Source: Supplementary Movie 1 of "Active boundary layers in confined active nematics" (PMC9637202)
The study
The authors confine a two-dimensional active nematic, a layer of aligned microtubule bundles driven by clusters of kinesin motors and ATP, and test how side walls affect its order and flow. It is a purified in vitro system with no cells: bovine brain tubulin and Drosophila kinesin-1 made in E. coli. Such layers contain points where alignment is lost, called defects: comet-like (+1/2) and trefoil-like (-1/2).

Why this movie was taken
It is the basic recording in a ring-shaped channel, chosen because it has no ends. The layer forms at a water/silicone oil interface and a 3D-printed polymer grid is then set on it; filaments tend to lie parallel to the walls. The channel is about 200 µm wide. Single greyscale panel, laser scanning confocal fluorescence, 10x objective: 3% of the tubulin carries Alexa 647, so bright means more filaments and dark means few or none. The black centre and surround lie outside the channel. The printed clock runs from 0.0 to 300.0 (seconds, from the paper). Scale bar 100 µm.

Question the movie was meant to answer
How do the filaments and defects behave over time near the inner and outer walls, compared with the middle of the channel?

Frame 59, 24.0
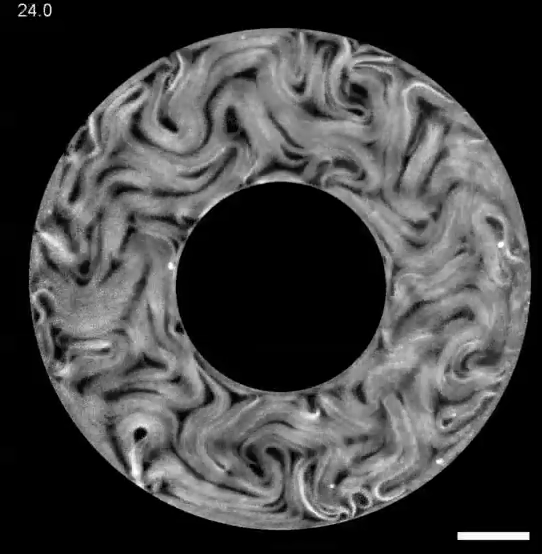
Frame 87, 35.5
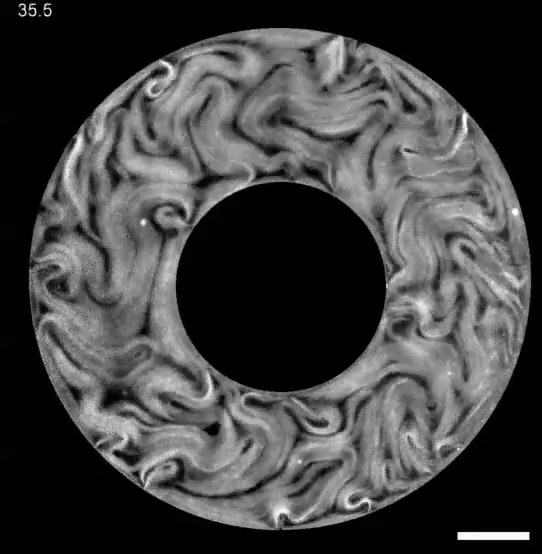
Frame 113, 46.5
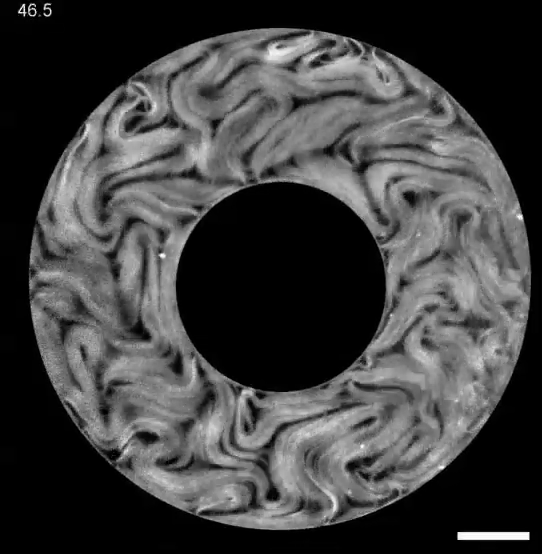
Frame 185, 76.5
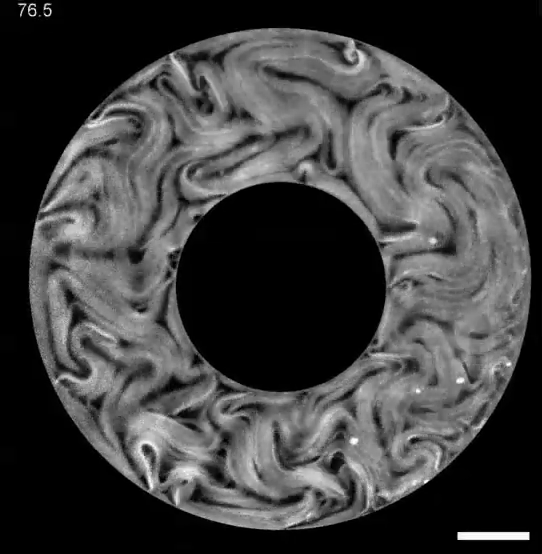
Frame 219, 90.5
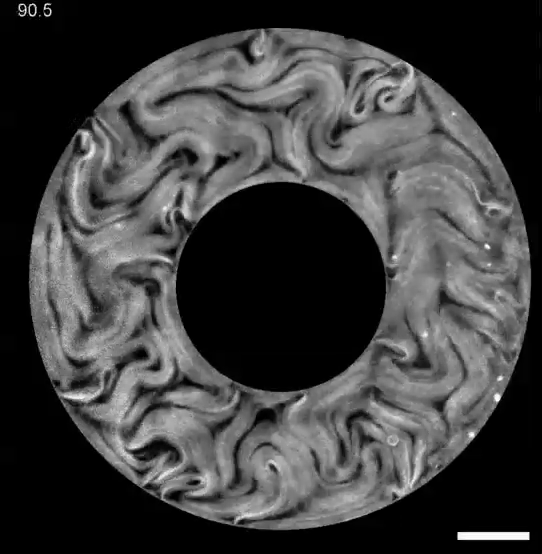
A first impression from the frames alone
Wall feet are born, slide and merge like a one-dimensional population of wall-bound defects. Seen: dense feet slide along the outer wall and meet (upper left by 70 s, near the bottom by 115 and 206 s), leaving aligned stretches. New feet then appear in such stretches (top at 154.0 to 157.5 s, lower left at 207.5 to 226.5 s). Known: parallel anchoring plus extensile stress makes aligned bundles bend-unstable. Inference: the wall layer has its own merging-and-emerging dynamics, with births balancing mergers, so foot number stays limited without the layer settling. This resembles the merging of sinks in spatiotemporally chaotic one-dimensional systems. The background names defects, but not a self-maintaining population of mobile wall defects.

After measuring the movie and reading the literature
Wall defects are born, slide and merge
In a ring of motor-driven filaments, small defects keep appearing along the walls, slide and join one another, so their number stays roughly steady; the movie's own paper already reports this as a main result.

The observation is real, but one number I first leaned on is weak. The tracker calls many track ends mergers at the walls (130 of 272 outer, 128 of 227 inner), yet it does so as often or more inside the layer, where there are no wall feet (238 of 377; 237 of 431). Its merger count is therefore no proof. What supports merging is direct viewing: trees of joining lines in the unwrapped outer wall, nearly all of 24 random births joining another line, most of 24 random 'lost' tracks running on into a trunk, and one merger close up in Movie 4. The eye checks were not blinded.

The number of feet is steady on both walls. On 230 degrees of the outer wall it is 14.3 +/- 3.0 with thirds of 15.0, 13.5 and 14.5; on the inner wall thirds are 13.4, 12.9 and 12.3. Births are frequent, about 259 and 211 tracked in five minutes. Two named events were checked in frames: closing feet at upper left and a birth at the top.

The gap idea is only partly right. On the outer wall births are scarce in gaps under about 60 µm and enriched at 63-113 µm (24% of 221 against 13% expected), but the rate does not keep rising in longer gaps. In Movie 2 nearly the whole wall is free, yet visible births sit beside the resident. Dependence on ATP cannot be tested, and the inner wall was not tested for gaps.

The three other movies opened agree by eye, though in Movie 5 the tracker loses more tracks than it merges (137 against 60 of 205).

All this is central to the source paper. It shows kymographs of this experiment, birth and merger, attraction forces, lifetimes and spacings, and a map of every nucleation along an annulus inner wall. It offers the chaos analogy tentatively. Charge, force and cause are the authors' results, not mine.

One small residue is left. On the outer wall feet drift towards about 220 degrees in all thirds and occupancy correlates between thirds. Against it: no such effect at the inner wall or clearly in Movie 5, and a similar signal deeper in the layer. Accidental roughness, which the authors concede, is the ordinary guess. I score the finding low because it is already in print.

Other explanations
1. Bulk defects merely passing the wall, or any band of this texture giving such tracks (about 5%). For: deep bands give as many or more tracker 'mergers'. Against: deep bands hold about 25 tracks instead of 13-15, and the paper's far-from-wall kymographs lack trees (Fig. 1c; Supp. Fig. 2).
2. Feet mostly vanish in place (about 7%). For: 126 of 272 outer and 137 of 205 Movie 5 tracks end as lost. Against: most of 24 outer losses viewed continue into a trunk; the paper calls annihilation with bulk +1/2 rare.
3. Births random regardless of gap (about 15%). For: birth angle uniform, p = 0.98; the paper calls positions random in its disk. Against: the gap shares above, on one wall of one movie, and the short-gap deficit may be partly tracker merging of close feet.
4. Added effect: feet drift to fixed sites set by print roughness on the outer wall (about 35%). For: occupancy correlates between thirds (mean r 0.57, best circular shift 0.48); drift towards about 220 degrees from both sides in all thirds. Against: similar contrast correlation 28-38 px inside (r 0.54), none at the inner wall (r 0.12, p 0.16), none clear in Movie 5 away from the notch (0.12, 0.43, -0.01); a few residents of 94-188 s could give it.

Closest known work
PMC9637202 (opened; the only paper opened): same system, same movie and same claim, including nucleation map, merger rule, lifetimes, spacings and chaos analogy. Left over: birth rate by gap length, and outer-wall statistics. PMC9929493 (search abstract only, not opened): an activity jump acts like a wall that traps defects; no births and mergers along a solid wall. Other hits were not closer.

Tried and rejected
Peak-linking tracker: broken tracks, replaced by interval tracking. Automatic merger fraction as evidence: rejected, because mid-layer controls score 238 of 377 and 237 of 431. 'Lost' read as vanishing in place: rejected for the outer wall after viewing 24. Simple gap threshold: not found. Wall corners as cause of resting sites: untestable, visible edge a perfect circle; Fig. 6 too coarse. Fixed sites in Movie 5 away from the notch: 0.12, 0.43, -0.01, not clear, though the measure finds the notch (z 5.8-7.9).

